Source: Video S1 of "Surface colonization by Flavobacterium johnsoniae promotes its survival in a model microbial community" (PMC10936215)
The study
The authors use a transposon screen and in-frame gene deletions in the soil bacterium Flavobacterium johnsoniae to study how it colonizes surfaces, alone and in a three-species model community. "Zorbs" is their name for motile biofilms of this species.

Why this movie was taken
To compare wild type and deletion mutants in the zorb assay. Each strain was seeded alone (10^7 cells in 2 µL of 1/10-strength tryptic soy broth) as a spot on patterned glass under fluorinated oil and filmed at room temperature. Bright-field, no fluorescent marker; label colours only identify strains. Four panels, one spot each: top left CJ1827 (wild-type parent); top right FJ0347 (deletion of fjoh_0347, predicted lipopolysaccharide biosynthesis gene); bottom left FJ2379 (deletion of fjoh_2379, predicted LysM peptidoglycan-binding protein); bottom right FJ0334 (deletion of fjoh_0334, predicted aminotransferase). Scale bars 500 µm. The printed clock runs from 00:00 to 18:00 h (the supplementary caption says 16 h); the frame interval is not stated.

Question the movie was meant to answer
How do the cells in each spot organise and move over time, and does this differ between strains?

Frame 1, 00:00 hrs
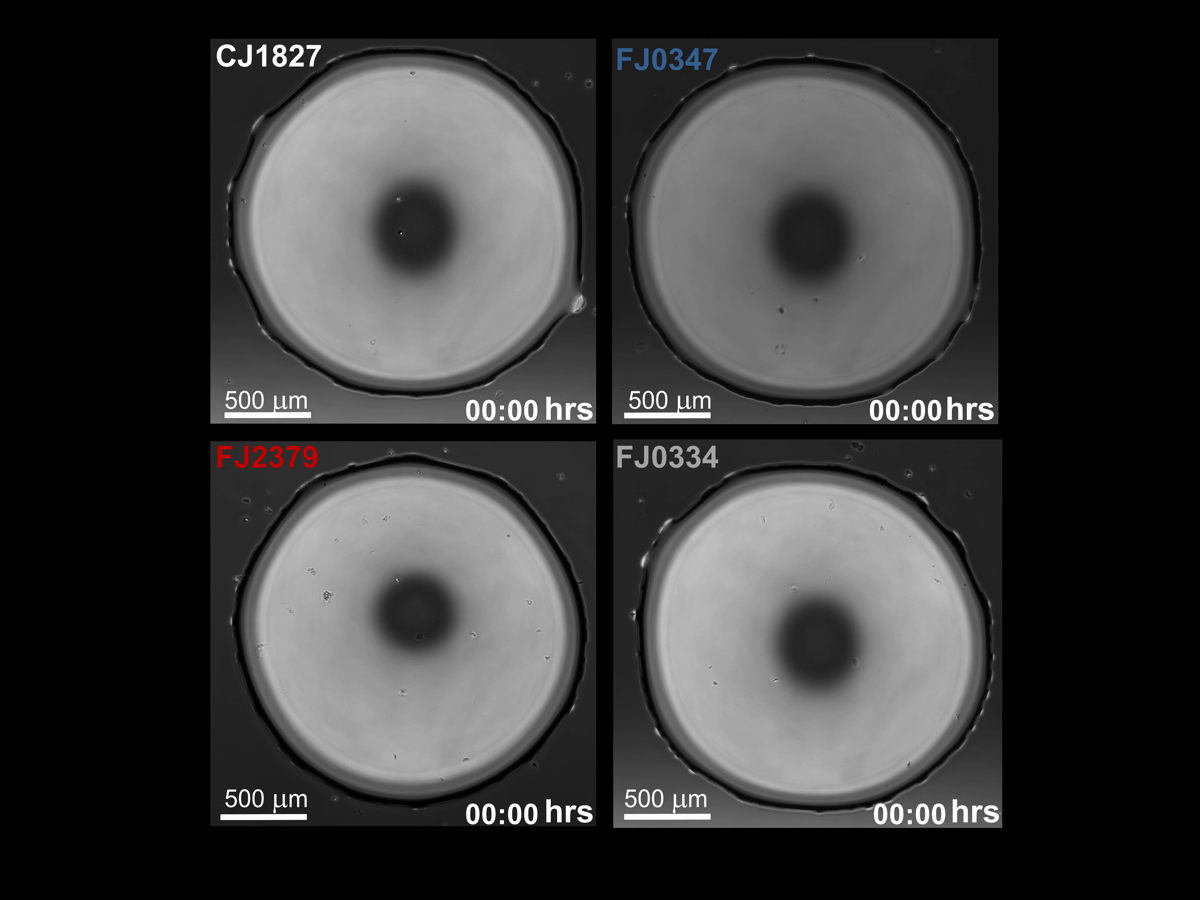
Each spot is a closed population of about ten million *Flavobacterium johnsoniae*, rod-shaped soil bacteria living in a shallow drop of dilute broth about 2 mm wide. A wettable spot patterned on the glass pins the drop, and the oil over it slows evaporation and probably lets oxygen reach these aerobic cells. From other work, this species has no flagella. It glides over surfaces as a motor in the cell envelope drives adhesins such as SprB, exported by the type IX secretion system, along the cell body. Cells that grip both the glass and each other can build biofilms, and in zorbs the whole aggregate moves; mutants lacking GldD or SprB make no zorbs (PMC8481357).

The deletions probe this through the envelope and metabolism: probable lipopolysaccharide synthesis (FJ0347), a probable peptidoglycan-binding protein (FJ2379) and a predicted aminotransferase (FJ0334). Any of them could alter adhesion, motor anchoring or growth, and the movie alone cannot separate these.

At 00:00 all four populations look unorganised. The cells, too small to resolve here, seem spread through smooth, even drops, with no zorbs or network. The scattered specks are probably debris or small clumps, as similar ones lie outside the drops. The central dark disc, alike in every strain, is probably the curved drop acting as a lens rather than a cell mass. The strains therefore start from comparable states.

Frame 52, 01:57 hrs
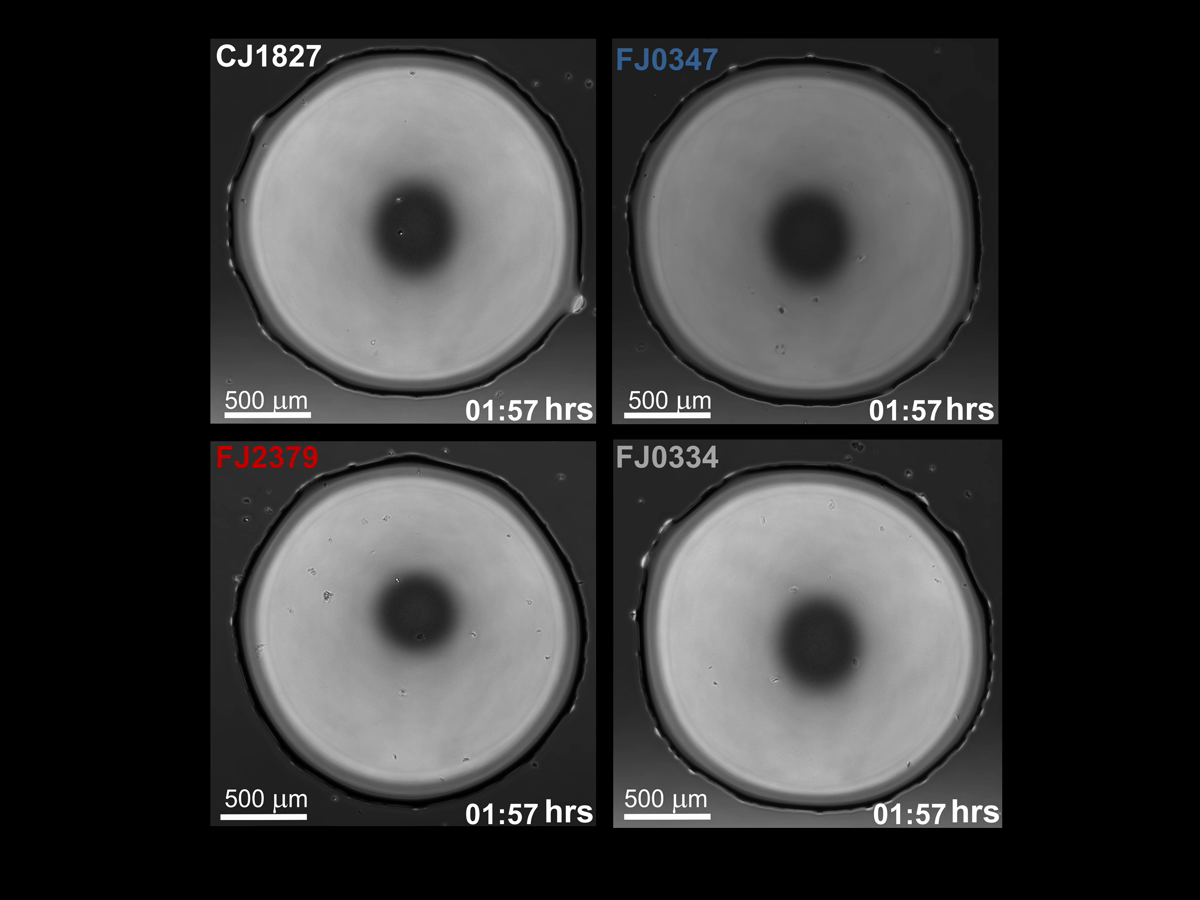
In their first two hours, none of the four populations builds a visible aggregate, network or moving front, and no strain difference has appeared. The drops stay almost uniform, with at most a faint grain emerging late that is too weak to call clustering. Individual cells may well be settling, attaching and gliding, but evenly spread movement would not show at this magnification.

Whether crowding limits them depends on the inoculum. Ten million cells over about 3 mm² of glass would be roughly three per square micrometre, enough to touch at once; but an earlier zorb protocol seeded 10^7 cells per mL, only about 20,000 per drop, which would leave them sparse (PMC8481357). In that work cells mostly stayed single and gliding, with minimal aggregation, for about six hours. The delay here may likewise reflect growth, settling, adaptation to dilute broth, and time to make or export the adhesins and matrix that bind cells together.

The specks inside the drops keep their places, which fits debris stuck to the glass and gives no sign of a collective flow strong enough to shift it. The unchanged central disc likewise supports an optical origin.

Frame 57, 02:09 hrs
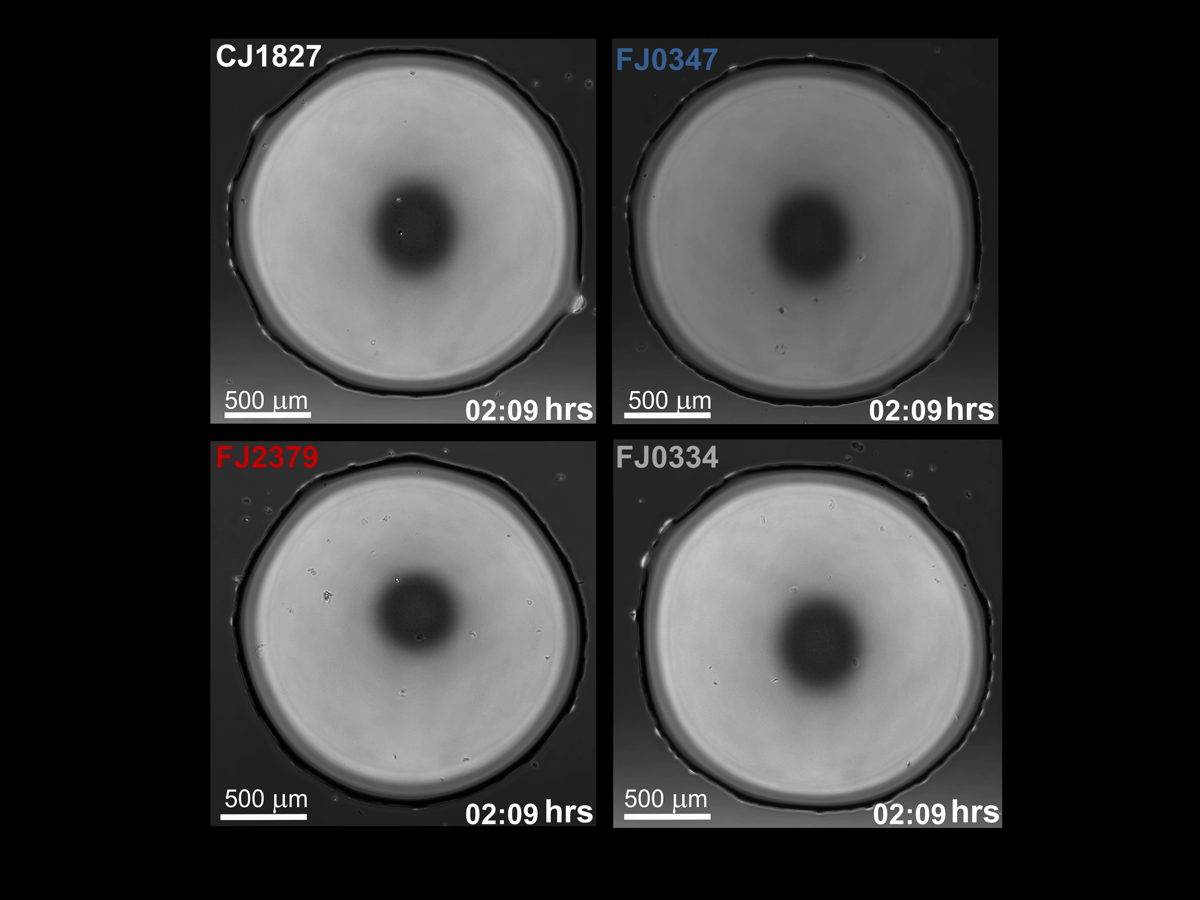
All four populations remain dispersed over these 12 minutes. Neither the wild type nor any mutant shows a cluster, network or front, and the strains still cannot be told apart.

The stillness says something about coordination. In other work, *F. johnsoniae* cells glide on glass at roughly 1–2 µm per second, so a cell holding one direction could cross several hundred micrometres in this time. Any gliding here is therefore probably unaligned, with frequent turns or reversals, or limited to a minority of cells, so it does not pile cells up in one place. Growth would also add little in 12 minutes, since doubling in dilute broth at room temperature probably takes hours. What seems to be missing is stable cohesion between cells, though clusters of only a few cells would escape notice at this magnification.

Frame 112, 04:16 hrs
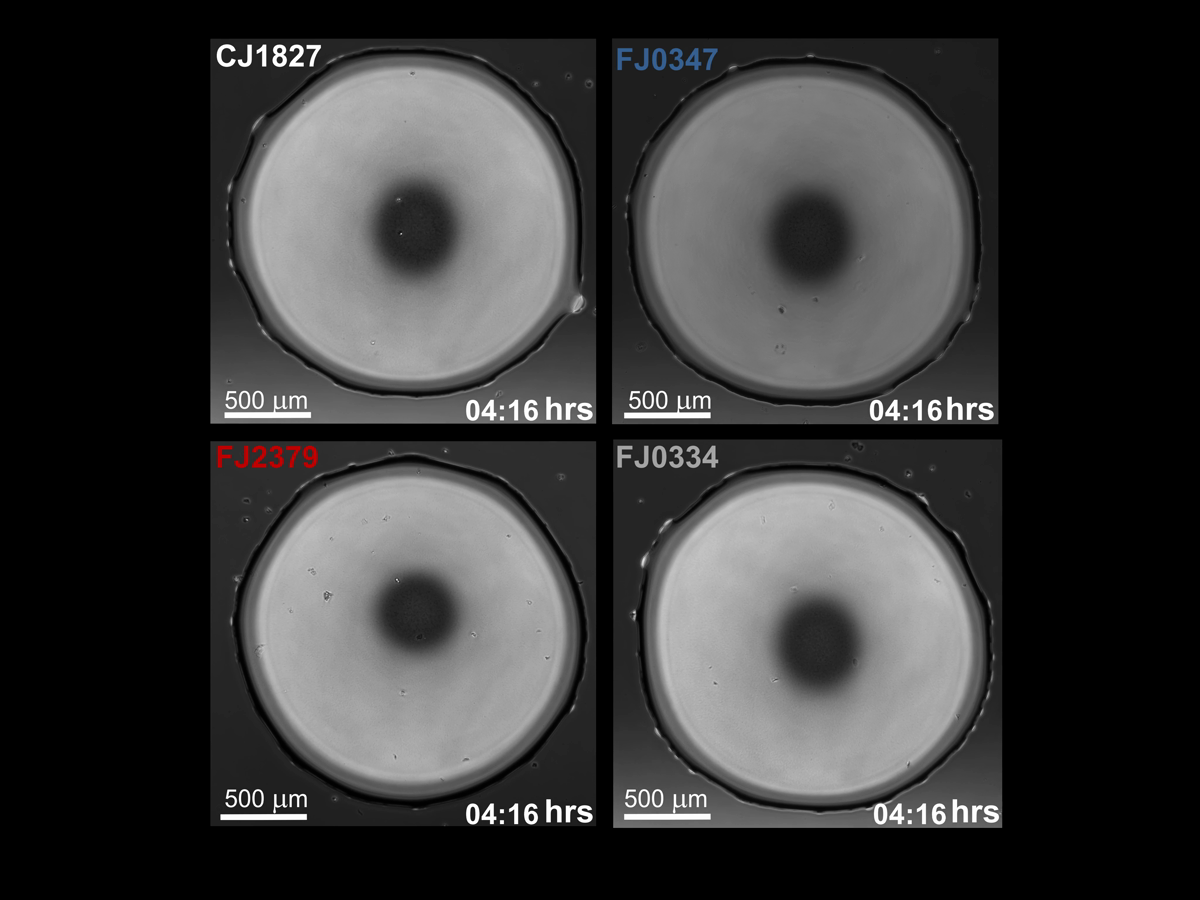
All four populations stay spread out for another two hours, with no zorb, network or advancing front. Because the wild type is still unorganised too, the mutants' lack of aggregates cannot yet be read as a defect: the dispersed phase simply lasts more than four hours in this assay, in line with the roughly six hours of mostly single cells reported before (PMC8481357).

What does change is slight and shared. By 04:16 the drops are finer-grained, most clearly in CJ1827, and about 1% darker, marginally most in FJ0334, while several stationary specks stand out less. The glass outside the drops keeps its brightness and the drops keep their shape, so lamp drift or evaporation is an unlikely cause. Growing cell numbers, or cells settling into a denser layer on the glass, would scatter more light and fit better. The change is evenly distributed, so cells are probably multiplying or settling where they are rather than being gathered. Any gliding still leaves no lasting accumulation, as expected if cell-to-cell bonds remain weak or brief.

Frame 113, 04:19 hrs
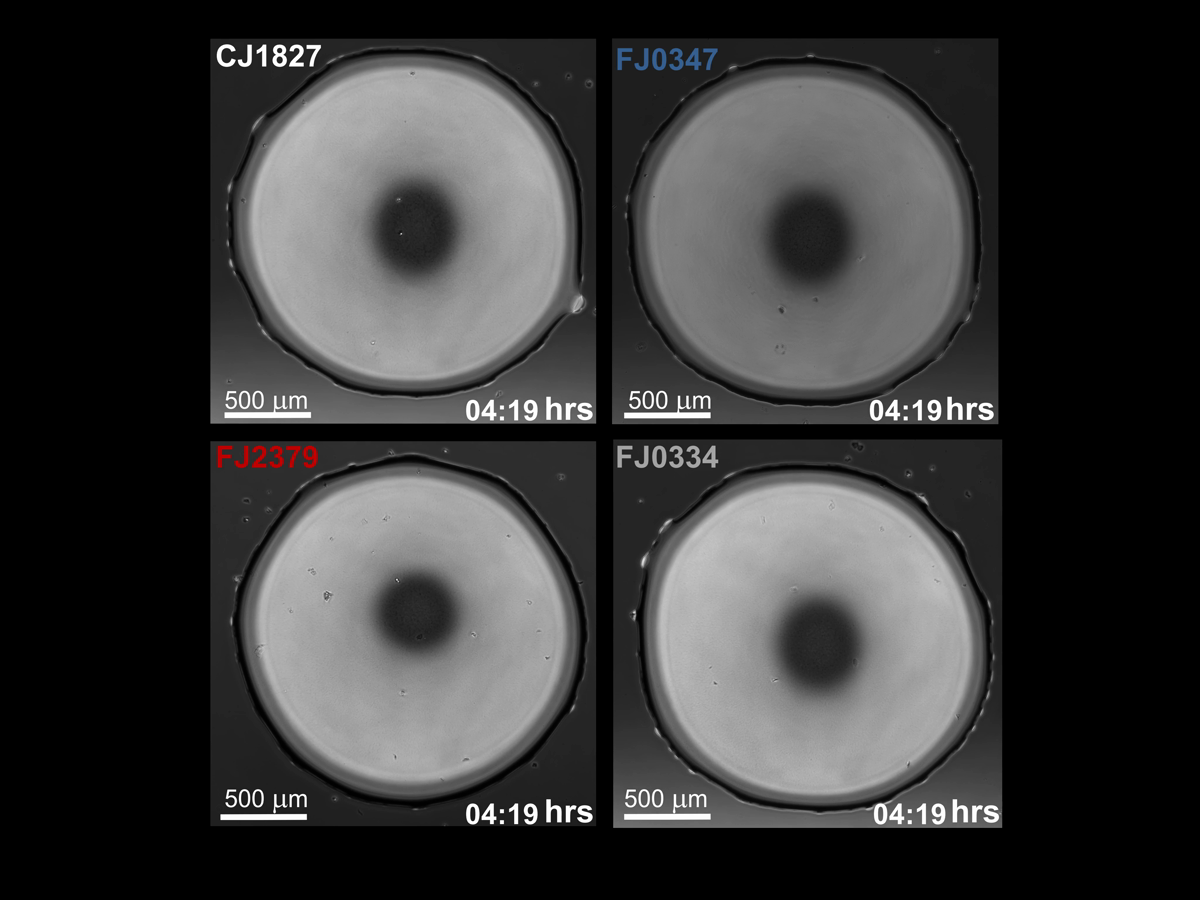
None of the four populations changed visibly between these images, which come from exposures about ten minutes apart although the clock advances only three. Wild type and mutants alike remain dispersed, with no zorb, network or front, and the specks within the drops hold their places.

The interval is too short to test whether the slight darkening seen by 04:16 came from growth. If these cells double over hours, ten minutes would add only a few percent, less than this imaging could show. It does indicate that no population has begun a rapid collapse into clusters. Individual cells may still be gliding, but whatever contacts they make are not yet building aggregates large enough to see. With the wild type still in this dispersed phase, the deletions cannot yet be judged for their effect on aggregation.

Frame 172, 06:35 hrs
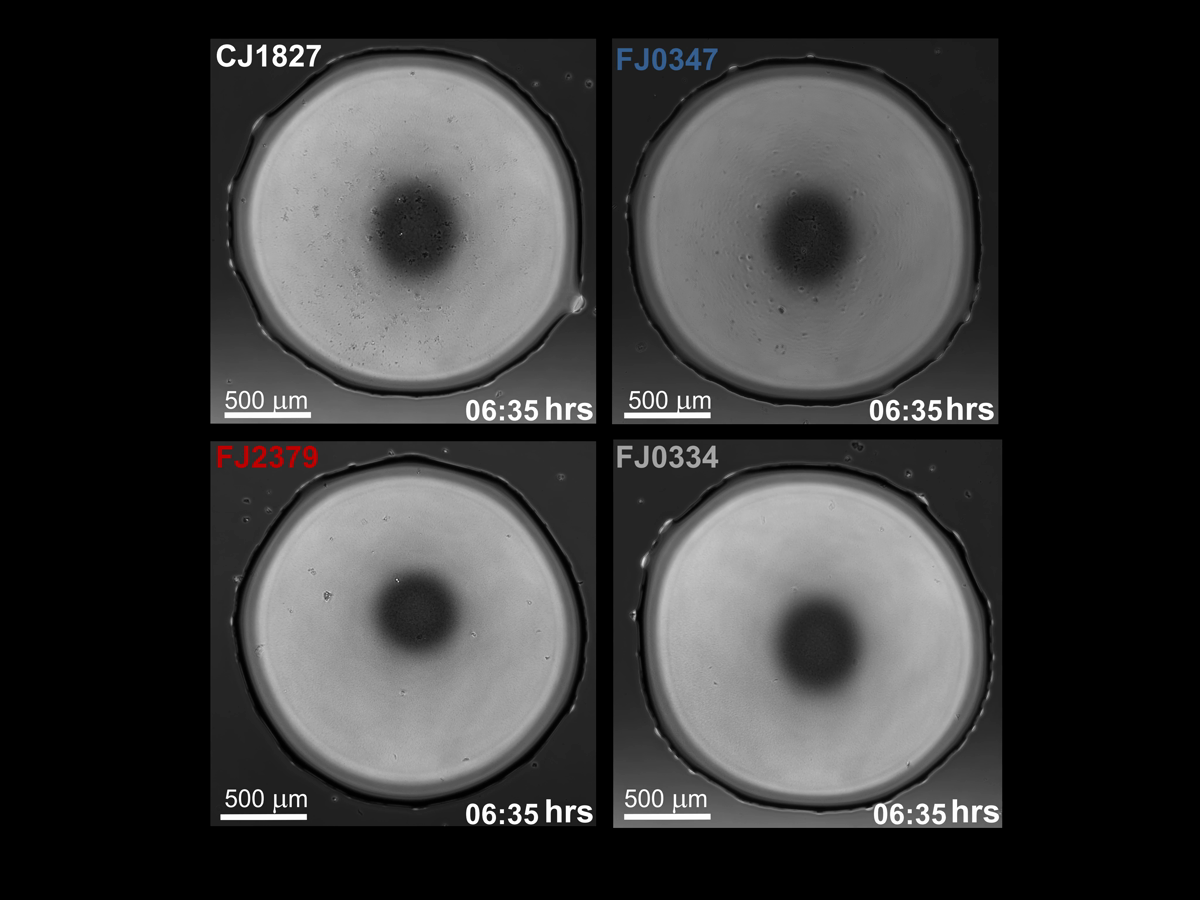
Wild-type cells have begun to stick together, ending the dispersed phase. The first tiny clumps stand out in CJ1827 at about 05:20–05:30, clear ones by 05:58, and by 06:35 several dozen irregular clusters, mostly 20–40 µm wide, are scattered through the drop. Each probably holds tens to hundreds of cells. They appear too quickly for division alone, so neighbouring cells are probably being recruited, by gliding or chance contact, once adhesins or matrix make their bonds last. Because clusters arise at many sites almost together, this looks like local nucleation across a population that has become sticky, rather than gathering at one centre.

FJ0347 starts within about half an hour, but differently: by 05:58 smoother, rounder spots and faint concentric ripples surround the centre. The ripples could be aligned cells or a buckling cell layer; altered surface polysaccharide might change how cells adhere, but this is a guess.

FJ2379 and FJ0334 remain dispersed, the first clear strain difference. They may be delayed rather than unable to aggregate.

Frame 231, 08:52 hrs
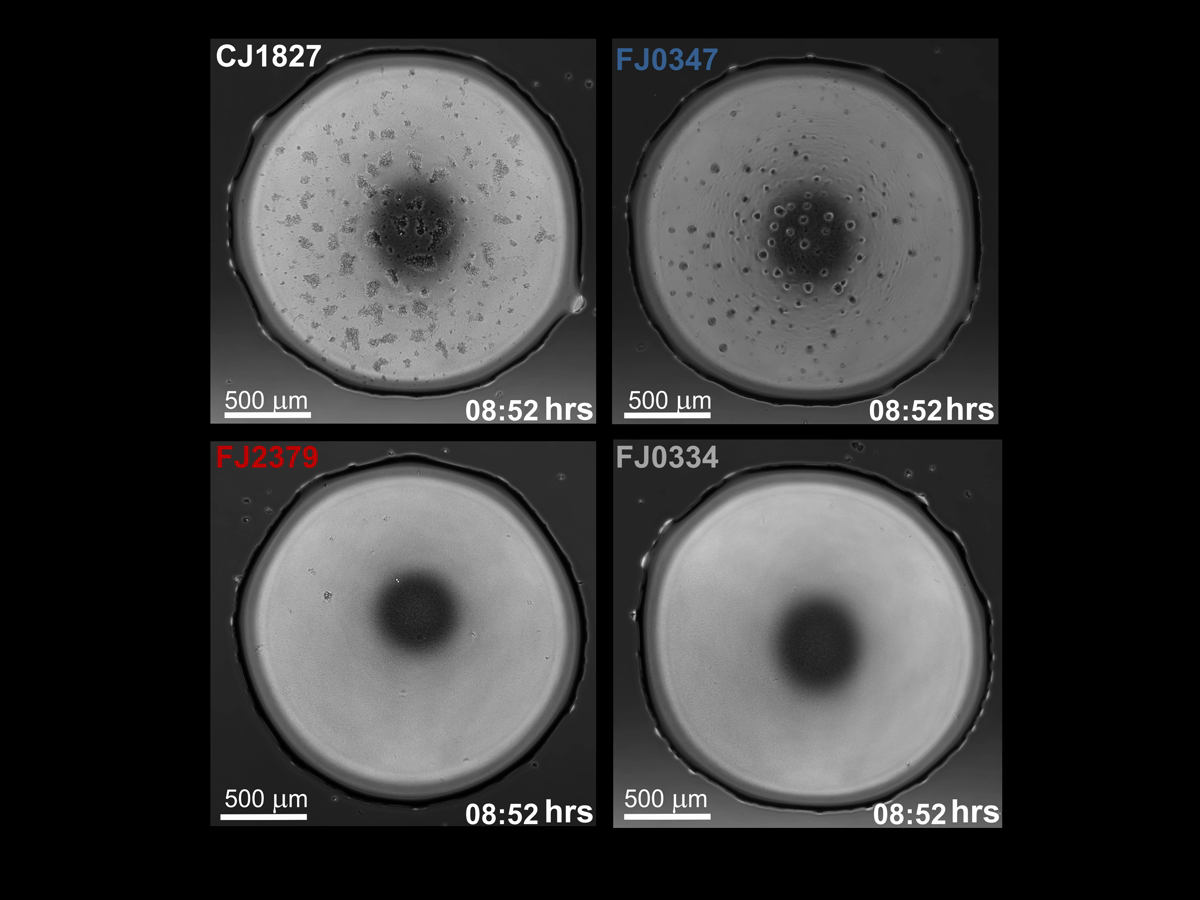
Wild-type cells are building their clusters into zorbs. The number of clumps in CJ1827 roughly quadruples until about 08:15, then levels off near 125 while the area they cover keeps rising, so new nucleation gives way to recruitment and some merging. They become flat-looking, ragged, granular islands, most 30–40 µm across and the largest about 100 µm. Gliding cells bound to one another could pull whole islands together, though individual islands cannot be followed reliably here.

FJ0347 cells also aggregate, in similar numbers but into separate round bodies, mostly up to about 60 µm wide, with sharp edges and little merging. Rounding suggests that cell-to-cell cohesion outweighs spreading on the glass. In other work zorbs of this species are near-spherical masses with a polysaccharide core (PMC8481357), so these are probably solid domes, though the image cannot show their height. Altered lipopolysaccharide might shift the balance between cohesion and grip.

FJ2379 and FJ0334 remain dispersed more than three hours after wild type began clustering. This strengthens the case for an aggregation defect, although slow growth or a long delay remains possible.

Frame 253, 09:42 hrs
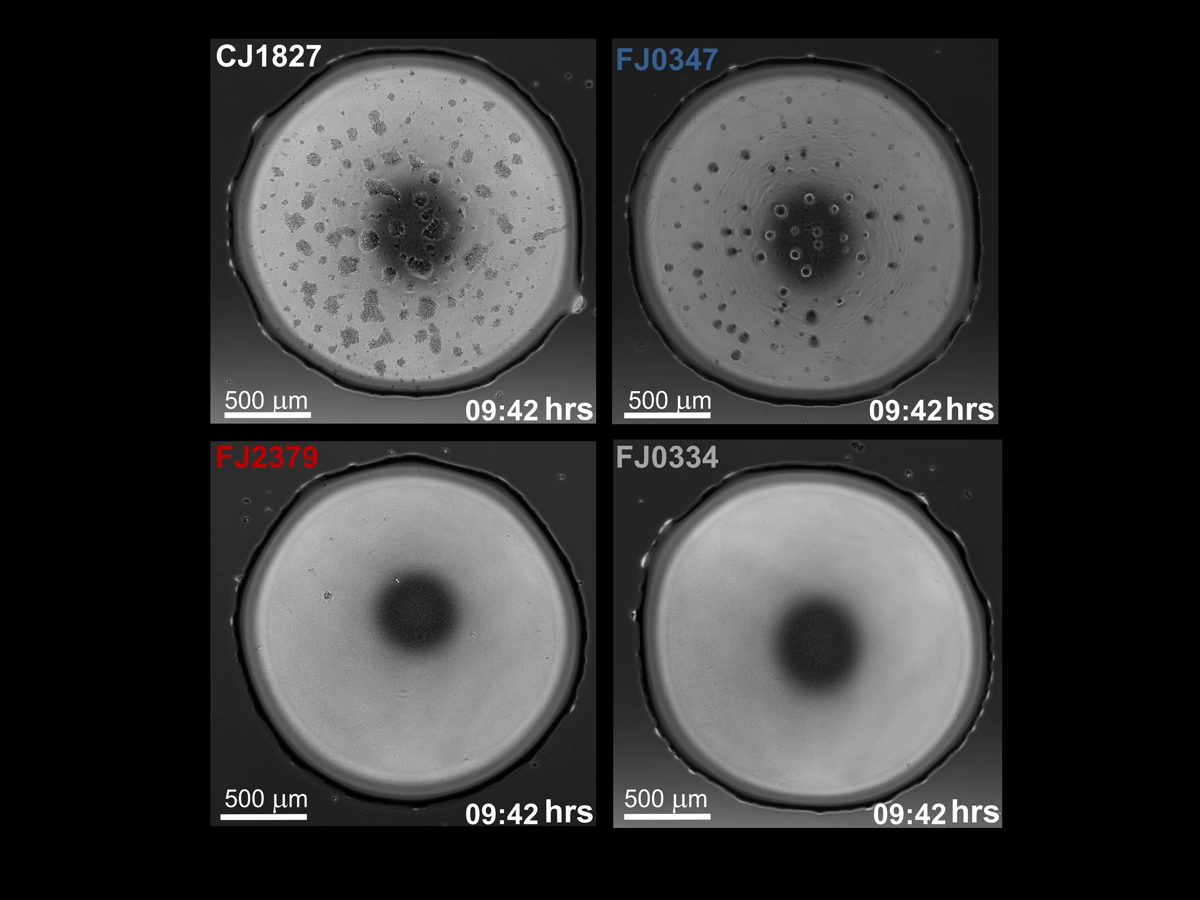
Wild-type cells are consolidating their islands into larger, more compact zorbs. Across CJ1827 the ragged patches fill out, and the largest now reach 120–150 µm. Cohesion is probably tightening as adhesins or matrix accumulate, while islands go on recruiting cells and merging with neighbours.

FJ0347 zorbs are moving too. One body forms by fusion at the lower edge of the central disc and then travels roughly 240 µm along and away from that edge in about 40 minutes, slowing at the end and doubling its width to about 100 µm. About 6 µm per minute is far below the single-cell gliding speed reported elsewhere, as expected if attached cells pull in conflicting directions, though slow flow could contribute. The bodies fall from about 120 to 95, so many probably fuse. These are therefore mobile aggregates, and losing this gene clearly does not abolish aggregation or group movement.

FJ2379 and FJ0334 remain dispersed, more than four hours after wild-type clustering began.

